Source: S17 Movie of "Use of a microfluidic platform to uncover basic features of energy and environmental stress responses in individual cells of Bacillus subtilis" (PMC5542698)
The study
The authors grow Bacillus subtilis in microfluidic side channels under constant medium flow, switch to medium containing a stressor, and follow activity of the general stress sigma factor σB in single cell lineages. Environmental stress is sensed by stressosomes containing RsbR proteins, of which there are four paralogs (RsbRA to RsbRD).

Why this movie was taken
It shows strain MTC1765, in which RsbRC is the only RsbR paralog (rsbRA, rsbRB, rsbRD and ytvA deleted; cells are also immotile), before and after 4% ethanol. Only the GFP channel is shown, in greyscale: the σB-responsive reporter PrsbV-mNeonGreen, brighter when more reporter is present. Cells grow in single file in vertical channels; mother cells are at the bottom, the feeding/waste channel is at the top. About 37°C, Lennox broth. Frames are 10 min apart; the printed clock (hours:minutes) runs from 00:00 to 25:40. The "+ 4% ethanol" label appears when ethanol is introduced. No scale bar.

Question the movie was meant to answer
Does reporter signal in RsbRC-only cells change when 4% ethanol is added, and if so, when, in which cells, and how does it behave over time?

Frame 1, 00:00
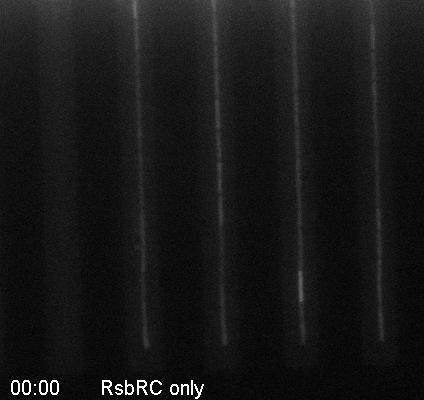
Each channel holds a line of *B. subtilis* descended from the mother cell at its closed end, whose growth pushes daughters toward the feeding channel. In unstressed cells, other work shows that the anti-sigma factor RsbW holds σB inactive while RsbRs and RsbS in the stressosome sequester RsbT. Environmental stress makes RsbT phosphorylate these proteins and leave to activate the phosphatase RsbU; dephosphorylated RsbV then draws RsbW off σB. PrsbV drives σB's own operon, so mNeonGreen reports that release, with a delay for synthesis and maturation. The reporter is probably stable and lost mainly by dilution through growth, so brightness reflects recent σB history rather than instantaneous activity. Here RsbRC must support ethanol signalling without its paralogs, so the experiment asks what response that one protein gives.

Before ethanol, σB is largely quiet: four filled channels carry only a faint, fairly even signal, which may combine basal expression and autofluorescence, while the leftmost channel appears empty. One short, sharply bounded segment a little above a mother cell is clearly brighter, so one cell, or a few sisters, holds more reporter than its neighbours. It probably experienced a spontaneous σB pulse or inherited reporter from one; a single frame cannot say whether σB is still active there.

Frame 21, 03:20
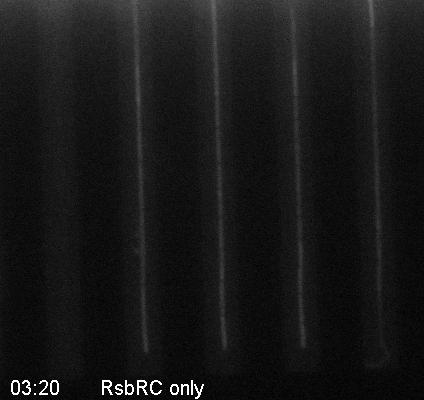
The cells are growing fast without stress, and growth is erasing the first σB pulse. By 00:30 the bright segment had moved toward the feeding channel, grown to three times its length and dimmed. Its total reporter rose until about 00:10 and then stayed roughly constant, so synthesis probably ended early and the sisters shared stable mNeonGreen until it blended in or left by 01:10. The cells below lengthened at a matching rate, with a doubling time near 23 minutes.

A comparable pulse then arose in the second lineage: its mother end had brightened by 01:50, cells just outward held about twice their neighbours' reporter at 02:30, and growth had diluted them or carried them off by 03:10. In the first lineage, cells near the closed end looped from about 01:00, probably buckling under growth; the straight cells beneath also held about twice the chain's usual signal, so modest σB output may have accompanied this before the loop left by 02:50.

The rightmost mother end probably lost cells. Its innermost stretch abruptly doubled in brightness at 02:10 without moving outward, then by 02:40 fell well below its neighbours, and by 03:20 only a faint filament curls into the closed end below brighter cells. Death with leakage of reporter fits better than σB switching off, since dilution cannot empty cells that fast.

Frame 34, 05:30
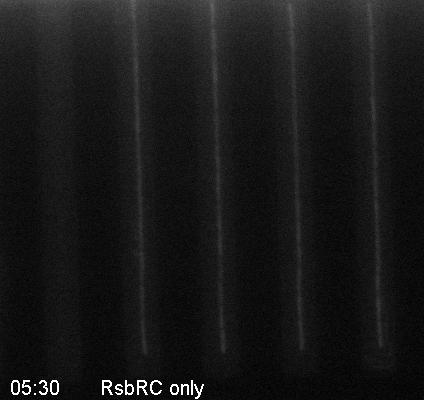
RsbRC-only cells still hold σB near its basal level. No ethanol label has appeared, and the four occupied lineages end the interval as faint and even as they began. Modestly brighter stretches arise in different lineages, such as the outer half of one chain at 04:00 and the outlet end of its neighbour at 04:50, but they fade or leave within 20 to 40 minutes. The rightmost mother end also brightens, to almost twice its neighbours' level at 04:20–04:50, then blends in as its daughters grow outward, so a mother cell can fire briefly without stress. None matches the first pulse in strength. The other mother cells show no sustained rise, which gives a fairly steady baseline for the ethanol switch.

The rightmost lineage has recovered a straight, evenly labelled chain at its closed end, already visible by 04:00, so living cells have taken over the mother position. The faint curved material stays beneath it, as expected if the emptied remnant of the lost cells is trapped below a growing lineage, though fluorescence alone cannot identify it.

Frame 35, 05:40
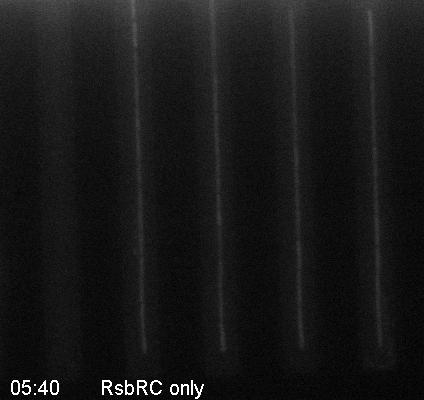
The RsbRC-only cells did not visibly change their σB output over these ten minutes. No ethanol label has appeared, and all four lineages, mother cells included, still carry the same faint mNeonGreen signal, so RsbW is probably still holding most σB inactive. The slightly brighter stretches in the outer halves of two chains at 05:30 are no longer distinct at the same places. At a doubling time near 20 minutes, growth should carry such cells outward and dilute their reporter within one frame interval, but differences this small could also be noise, so I would not call them σB pulses.

The faint material beneath the rightmost mother cell now lines the channel's closed end. It was absent during the first two and a half hours and appeared only once the innermost cells there had faded, so it is probably their emptied remnant pressed against the wall rather than a property of the channel itself.

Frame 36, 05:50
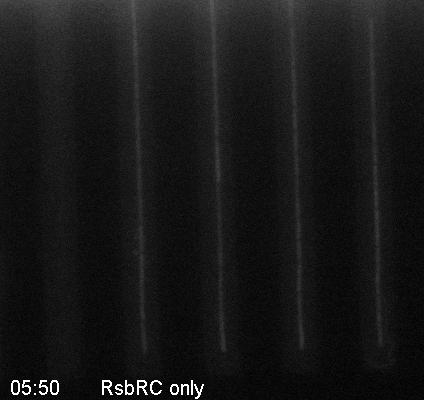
The RsbRC-only lineages remain near their σB baseline, with no ethanol label yet, but a cell or short run of sisters midway along the second occupied channel now stands out modestly from its neighbours. Its mother-side edge is sharp, as expected at a boundary between cells with different reporter content. A fainter bright stretch lay closer to the mother cell at 05:40, and its outward displacement roughly fits the growth rate inferred earlier, so these may be the same cells.

If so, growth alone should have dimmed them; their greater contrast would suggest some new mNeonGreen synthesis or maturation after a small, spontaneous release of σB from RsbW. A focus change or noise could also explain so slight a difference, and the next frame should show whether the segment persists and moves outward. The mother cells and the other lineages show no matching rise, so this is not a shared stress response.

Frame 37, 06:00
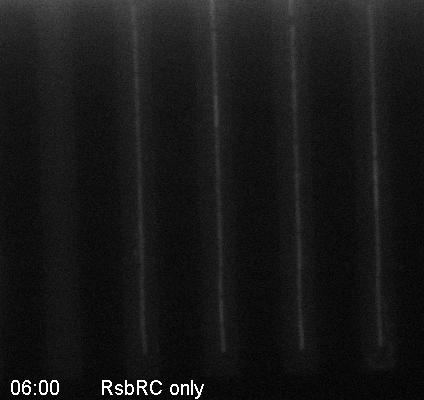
The bright cells in the second occupied channel persisted and moved outward, so they probably do hold more mNeonGreen than their neighbours, which makes noise or a brief focus change less likely. Their sharp mother-side edge is now about a third farther from the closed end, implying a doubling time near 25 minutes, close to the earlier estimate. They have not clearly dimmed despite this growth, so some reporter synthesis or maturation may still be offsetting dilution after a small, spontaneous σB release.

The rightmost lineage may hold a similar group: a slightly brighter stretch has moved outward by a comparable factor, though its edges are softer. Near the outlet of the third occupied chain, a short dark break probably marks separating cells or a dim cell.

The mother cells remain near baseline and no ethanol label has appeared, so these weak differences belong to individual sublineages, with no shared response through RsbRC.

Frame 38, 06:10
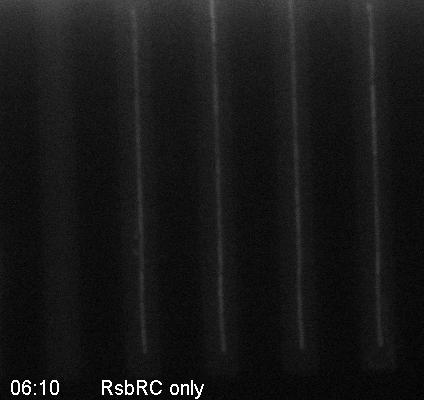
The rightmost lineage does contain a group of cells with slightly more mNeonGreen. Both ends of its brighter stretch are now sharper and lie about 1.4 times farther from the closed end, as expected if all the cells below are growing with a doubling time near 20 minutes. The stretch itself lengthened by about half, so these sisters are growing too. They remain distinguishable but are not clearly brighter, which fits inherited reporter being diluted, perhaps with a little continued synthesis after a weak, spontaneous σB release.

The bright cells in the second occupied lineage have left their former position. Growth should have carried them close to the outlet, where a modestly brighter stretch now lies, though brighter background there makes the match uncertain. The dark break in the third chain is also gone, probably pushed out.

No ethanol label has appeared, and the mother cells stay near baseline, so these remain isolated sublineage differences rather than a shared RsbRC response.

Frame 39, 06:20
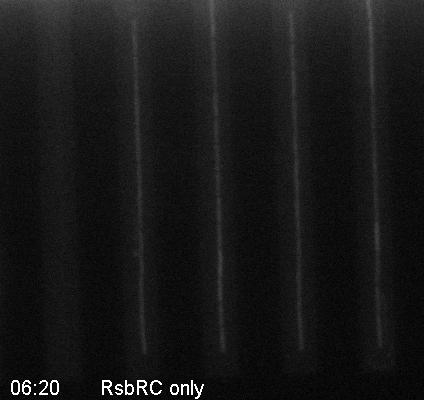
One short run of cells in the rightmost lineage, a few generations out from its mother cell, now holds more mNeonGreen than its neighbours. It has a fairly sharp mother-side edge. These are not the bright sisters of 06:10, which growth should have carried to the outlet or out of the channel. They may descend from slightly brighter cells nearer the mother at 06:10, since that displacement roughly fits a doubling time near 20 minutes. If so, they gained contrast while growing, which suggests a small, spontaneous σB release that outpaced dilution, though one frame cannot rule out noise or focus.

The second occupied lineage also carries a modestly brighter stretch nearer its mother cell, more weakly supported. The other two chains are nearly even.

No ethanol label has appeared and the mother cells show no clear rise, so RsbRC-only cells still mostly keep σB quiet, with weak differences arising independently in sublineages.

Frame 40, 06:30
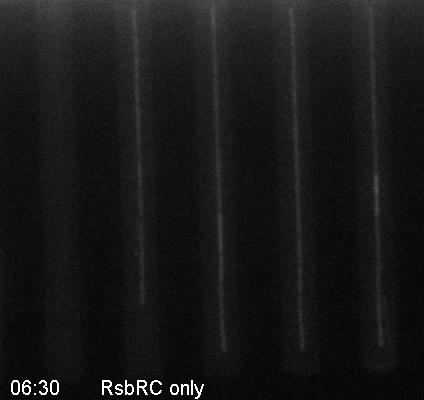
A short run of cells in the rightmost lineage has gained mNeonGreen while growing, so a spontaneous σB pulse there is now the best reading. Both edges of the 06:20 bright segment lie about 1.4 times farther from the closed end, a doubling time near 22 minutes, and the segment lengthened by about half. Dilution alone should have dimmed it, yet it is brighter, so new reporter synthesis or maturation has outpaced growth. Its outer part is brighter than its inner part, probably because sisters differ in σB output.

The brighter stretch in the second occupied lineage moved out at a similar rate without clearly dimming, consistent with weaker synthesis.

In the first occupied channel, the chain no longer reaches the closed end. It may have slipped outward, or its innermost cells may have lysed or lost signal; fluorescence alone cannot tell. The other three mother cells remain near baseline, and no ethanol label has appeared.

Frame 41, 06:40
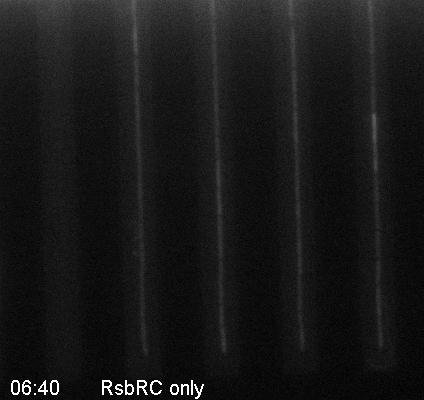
The σB pulse in the rightmost lineage is still adding reporter. Both edges of the bright segment lie about 1.37 times farther from the closed end, again a doubling time near 22 minutes, and the segment lengthened by a similar factor. If its cells had only shared existing mNeonGreen, their total would have stayed constant and each would have dimmed; instead the segment's total signal above its neighbours grew about 1.6-fold, so synthesis or maturation has at least kept pace with growth. The outer cells brightened further and remain sharply bounded, while the inner cells about held their level. The two groups therefore keep different reporter levels, probably because related cells differed in the size or duration of σB release.

The brighter stretch in the second occupied lineage also moved outward and became less distinct, as dilution predicts.

The first chain again reaches the closed end, probably by growing back into the gap or sliding inward. This fits an earlier outward slip, though neighbours replacing a lost mother cell would look similar. No ethanol label has appeared, and the mother-end cells stay near baseline.

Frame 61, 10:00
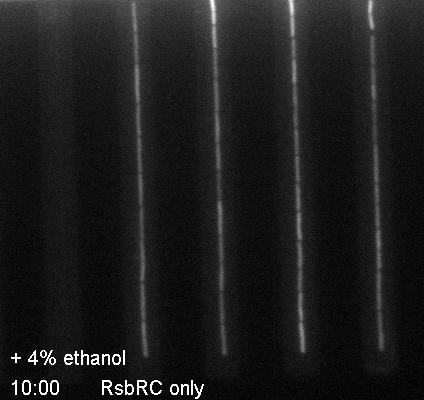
Ethanol is now activating σB in all four lineages through RsbRC alone. The label comes on at 09:00; reporter stays flat through 09:20, starts up in every lineage at 09:30, and by 10:00 has roughly doubled from mother cells to outlets. Such a shared rise differs from the earlier sublineage pulses and fits ethanol freeing RsbT from stressosomes in most cells, leading RsbW to release σB; transcription, translation and maturation probably account for the lag and gradual climb. Growth slows meanwhile, to a doubling time near 33 minutes by 10:00, but weaker dilution alone could not double the reporter in half an hour.

Cells differ in output: neighbours within a chain vary, and those at the outlets of three channels are brightest. Diffusion should equalise ethanol along a channel quickly, so this may reflect local conditions or brighter background there.

Before the label, σB was not fully quiet. The 06:40 pulse had gone by 07:10, and a modest one in the second lineage built up as its cells moved outward between 07:00 and 07:50. The third lineage's mother end brightened from 08:30 and the rightmost by 08:50. These were probably spontaneous: they preceded the label, and the third had begun to fade by 09:20, before the shared rise.

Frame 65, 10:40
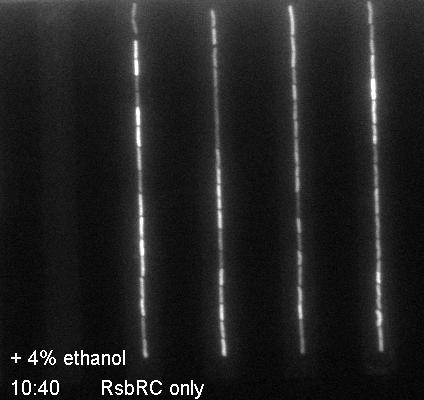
ΣB output is now uneven, as single cells or small groups of sisters fire strong pulses on top of the shared rise. In the first lineage, two cells stood out at 10:20, brightened sharply by 10:30 and remain bright as two short runs of sisters. A cell in the rightmost chain did much the same, while a pair in the second had risen by 10:10 and left through the outlet. Dimmer cells lie directly beside them under the same medium, so the variation probably arises within cells, perhaps in RsbT release or in the feedback through σB's own operon.

The bright cells move outward about 1.2-fold per frame, implying a doubling time near 38 minutes, so ethanol has slowed growth. Dilution is weaker, but the rapid brightening still requires new reporter.

The third lineage responds more weakly, and its mother end has dimmed by about a quarter since 10:10 while barely lengthening. Dilution can explain little of that loss, so besides a fall in output, damage with leakage of reporter is possible there. The brightest cells are no longer confined to the outlets, which argues against an ethanol gradient.

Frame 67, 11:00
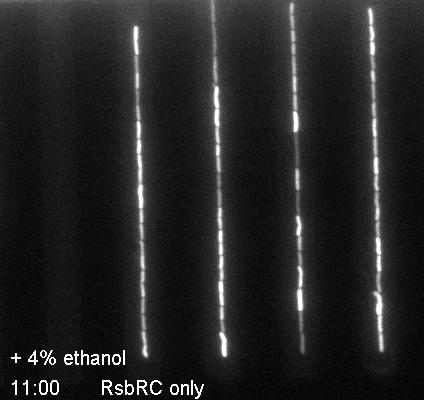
Ethanol-treated cells keep firing σB pulses at different times, and close relatives can differ sharply. In the third lineage, the mother cell stays dim while the cell directly beside it brightens strongly. Farther out, another cell brightens over both ten-minute steps beside a dim neighbour that lengthens about 1.5-fold, so low reporter there does not mean growth has stopped. RsbRC can therefore support a strong response in this lineage, and my earlier "weaker response" describes particular cells rather than the whole chain.

The second lineage's mother cell also brightens clearly by 10:50 and stays bright, while its outer pulse persists as it moves outward. Bright cells in the first chain and the rightmost chain are leaving through the outlets. Displacement of about 1.2-fold per frame again implies a doubling time near 40 minutes.

In the rightmost lineage, a kinked cell near the mother now has one pole protruding beside its neighbour, probably from growth pressure. Overlapping cells may exaggerate its brightness.

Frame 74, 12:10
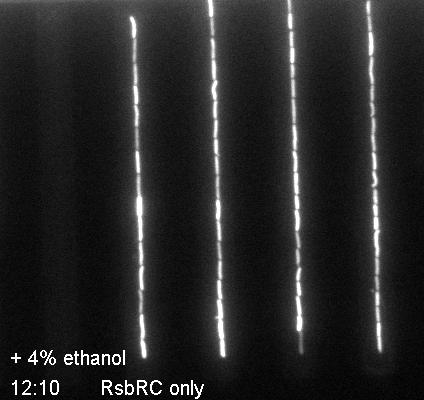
The RsbRC-only cells are sustaining their ethanol response, with σB reporter still high in nearly every cell three hours after the label came on. With growth continually diluting mNeonGreen, this requires ongoing synthesis. Output looks more even, partly because the dim cells of the second and third lineages have grown out and been replaced by brighter descendants, though many cells now reach the top of the display range, which hides differences among them. Pulses still arise: the first lineage's mother cell has brightened since 11:40, and a bright group formed farther out. Marked cells move outward about 1.15- to 1.2-fold per frame, a doubling time of roughly 40–50 minutes.

The third lineage's mother end behaves differently. Its two dim cells barely lengthened through 11:30; by 11:40 the outer one had vanished, leaving a gap, and its bright neighbour then slid inward to touch the short dim cell that remains, which has not visibly grown. The lost cell probably lysed. Damage or reporter leakage therefore explains the dimness at this mother end better than a simple fall in σB output.

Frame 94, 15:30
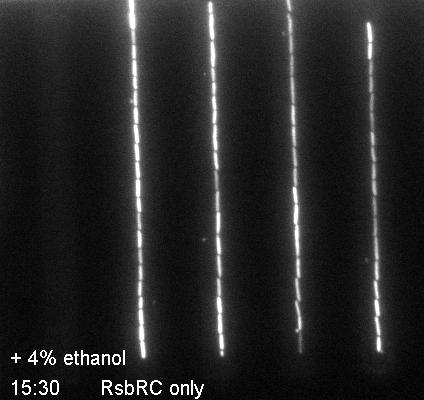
The RsbRC-only cells are still making σB reporter more than six hours into ethanol, with no return to the pre-ethanol baseline. Several growth doublings since 12:10 would have diluted the earlier mNeonGreen severalfold, so continued synthesis must replenish it, probably because RsbRC stressosomes keep releasing RsbT.

Output is uneven again within that raised state. In the first lineage, cells near the mother brightened by 13:20; their bright group grew, travelled outward and approached the outlet by 15:30, implying a doubling time near 40–50 minutes. Another bright group crossed the rightmost chain, while longer stretches there and in the outer third chain are dimmer. Part of this dimming is probably imaging, because every lineage lost brightness together between 14:20 and 14:30, in the rightmost chain faster than growth could dilute it. The contrast between neighbours within a chain still suggests staggered σB pulses over a sustained response.

The dim cell at the third lineage's closed end has not grown in over three hours, yet keeps most of its faint signal, so it is probably dead or arrested and its reporter is stable without growth. Its neighbour now founds the growing chain; it bent by 15:00, probably under growth pressure, and became dimmer, so σB output there may have fallen.

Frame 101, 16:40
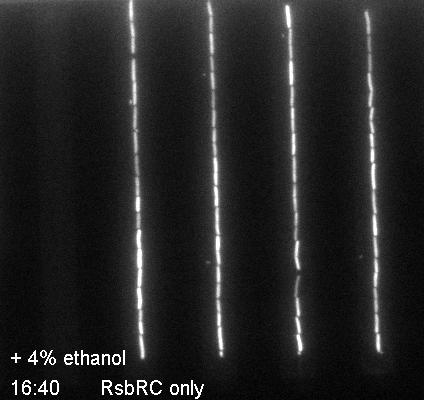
The RsbRC-only cells still maintain σB output more than seven hours into ethanol, with staggered pulses passing through the lineages. In the first chain, cells a few generations from the mother brightened around 16:00 and grew into a long bright run. Its outer edge moved outward about 1.15-fold per frame, implying a doubling time near 50 minutes, so new mNeonGreen must offset dilution. The previously bright outer chain left, followed by dimmer relatives. In the rightmost lineage, brighter cells replaced the dim stretch.

The third lineage's arrested cell vanished from the closed end between 15:40 and 15:50, supporting death, probably by lysis. The space stayed empty through 16:00, then the living chain occupied it by 16:10, with bright cells at its end. Farther out, a bright cell faded to less than half its level by 16:20 and was gone by 16:30, leaving a gap about one cell long while the cells on both sides kept their brightness; the gap had narrowed by 16:40. Loss of reporter before disappearance fits lysis of a second cell better than separation of the chain. RsbRC signalling therefore persists despite local cell loss.

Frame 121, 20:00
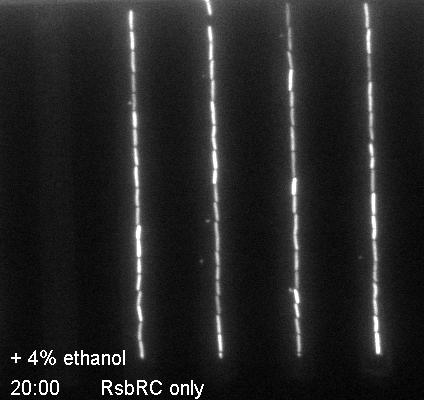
The RsbRC-only cells are still producing σB reporter eleven hours into ethanol, and each lineage repeats the same pattern: a cell near the closed end fires, its descendants carry the mNeonGreen outward, and dimmer relatives follow. In the rightmost lineage, the mother cell was bright by 18:20 and still is at 20:00, despite about two doublings. It founded a long bright run by 19:30, so its σB output probably stayed high or recurred. In the second lineage, a strong pulse near the mother around 17:50 evened out by 18:50, leaving a dimmer stretch near the mother now.

A bright cell in the third lineage at 19:30 probably divided into daughters of unequal brightness. Their displacement implies a doubling time near 45–50 minutes, so growth has not slowed further.

The gap in that lineage closed by 16:50. The dim cell beside it then lengthened and moved outward, so it was alive; the missing cell was its outer neighbour, and the survivors closed over its place.

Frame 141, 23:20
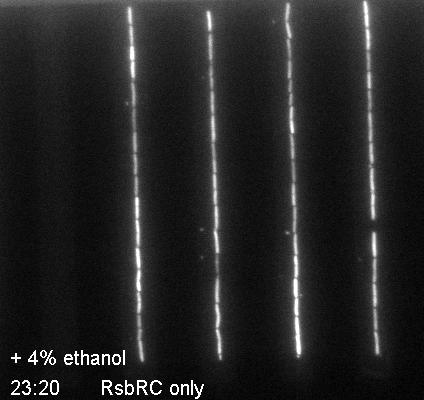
The RsbRC-only cells keep activating σB more than fourteen hours into ethanol, and the high state is now passing between mother-cell lineages. In the third lineage, cells at the closed end brightened by 22:10, and by 23:20 they head a long bright run, so a new pulse probably began there. In the rightmost lineage the opposite happened: the mother cell, bright since about 18:20, was dimmer than the run beside it by 22:10 and fell further by 23:20. Its σB output probably fell, letting growth dilute its mNeonGreen, so high output there lasted hours but was not permanent. A shared dip across all lineages from 21:10 to 21:50 is a loss of focus, not a fall in σB.

In the second lineage, one cell brightened between 21:10 and 21:40 and then moved outward, implying a doubling time near 40–50 minutes, so growth remains steady.

The rightmost chain lost cells twice. At 22:50 a bright stretch about two cells long was missing, and the chain had closed over it by 23:00; at 23:20 a second gap stands where a bright, kinked cell had been. Each time the outer cells had also slid inward, as expected if cells lysed, whereas simple separation would have pushed them out.

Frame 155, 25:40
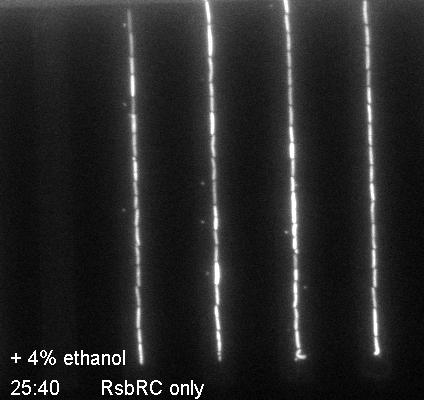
The RsbRC-only cells still make σB reporter more than sixteen hours into ethanol, and a mother-end lineage can re-enter the high state after leaving it. At the rightmost closed end, dim cells brightened by 24:30 and strongly by 24:50, then seeded the bright run still there at 25:40. New σB release probably drove this. In the second lineage, cells near the mother also brightened by 24:50, while the first is now more even. In 2% ethanol, other work finds repeated, stochastic σB activation in RsbRC-only cells against one synchronous peak in wild type, which then falls without quite reaching baseline [PMC9765535]. Repeated firing, rather than a σB that never shuts off, therefore probably sustains the response here.

In the third lineage, a small lateral bud-like cell or pole, visible by 24:10, was carried outward at a rate implying a doubling time near 50 minutes, and the closed-end cell curled into a hook. Growth pressure, misplaced division or wall damage could explain these shapes; side-by-side cells may exaggerate brightness.

The rightmost gap had closed by 23:30. In the third lineage a gap opened at 25:20, its outer neighbour seems to have gone too by 25:30, and the chain had closed by 25:40; the outer cells slid inward, so cell loss is likelier than chain separation.

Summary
RsbRC stressosomes are thought to hold RsbT until stress frees it. RsbT then activates RsbU, which dephosphorylates RsbV, and RsbV draws the anti-sigma factor RsbW off σB. PrsbV-mNeonGreen reports the result, blurred by maturation and dilution.

Without ethanol, the four lineages kept σB mostly quiet while doubling about every 22 minutes. Sublineage pulses appeared (00:00, second lineage about 02:30, 06:20–06:50, second lineage 07:00–07:50) and growth diluted them or carried them out; two mother ends brightened from 08:30. The ethanol label came on at 09:00. Reporter stayed flat for 20 minutes, began rising in every lineage at 09:30 and had roughly doubled from mother cells to outlets by 10:00. From 10:20, individual cells added strong, staggered pulses. Doubling slowed to 33 minutes by 10:00 and 45–50 minutes later, but growth continued, so the high signal through 15:30 and 25:40 required continuing synthesis. Bright and dim mother-cell states lasted hours, and descendants carried them outward. Cells were lost now and then, in the third and rightmost lineages especially, and neighbours closed the gaps.

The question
Yes: reporter rises after ethanol in all four lineages, in mother cells and descendants. The shared rise starts about 30 minutes after the label, is clear by 10:00, strong by 10:30 and reaches a plateau by about 11:40. It then stays far above the 00:00–06:40 baseline to 25:40, while individual cells fire at different times. The movie answers how σB itself behaves only partly: stable reporter hides shut-off, slower growth raises reporter even at constant synthesis, up to half of the cell signal reaches the display maximum around 12:10, and shared dips at 14:30 and 21:10–21:50 are imaging changes. The companion movies help. Wild-type and RsbRA-only cells in 4% ethanol fire together, peak at about 10:10–10:30, then fall by roughly a quarter to a plateau that also persists to the end. Persistence of the reporter at this dose is therefore not peculiar to RsbRC; the gradual, staggered rise without a synchronous overshoot is. Cells without RsbU, in 2% ethanol, rise only about 1.5-fold, which supports the stressosome route, though dose and display scale differ.

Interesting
1. A mother lineage can switch between long-lived states. The rightmost mother end was bright from about 18:20, dim by 23:20 and bright again by 24:30–24:50. Feedback through σB's own operon could prolong each state. Repeated, stochastic activation in RsbRC-only cells is also reported in 2% ethanol [PMC9765535]. The reporter pattern is fairly certain, the mechanism speculative. Test by calculating promoter activity from growth-corrected traces, and by expressing *rsbV*, *rsbW* and *sigB* from a σB-independent promoter.

2. Ethanol roughly halved growth rate, with no recovery over sixteen hours. Growth had already slowed by 10:00, before reporter was high, so direct ethanol toxicity is likelier to start it than the cost of σB output, though that cost could add later. I am confident of the slowing, not its cause. Test with a *sigB* deletion under ethanol, and by inducing σB without ethanol.

3. Single cells probably lyse inside otherwise growing chains. In the third lineage two mother-end cells stopped growing and vanished (11:40, 15:50), a bright cell faded and disappeared by 16:30, and the rightmost chain lost bright cells at 22:50 and 23:20. Gaps also appear in the wild-type 4% movie, and cells faded at the rightmost closed end before ethanol (02:40), so this is neither peculiar to RsbRC nor solely due to ethanol. Ethanol could weaken membrane or wall, and confinement could add stress. Confidence in loss is moderate, in its cause low. Test with phase contrast, membrane dye and propidium iodide, with and without ethanol.

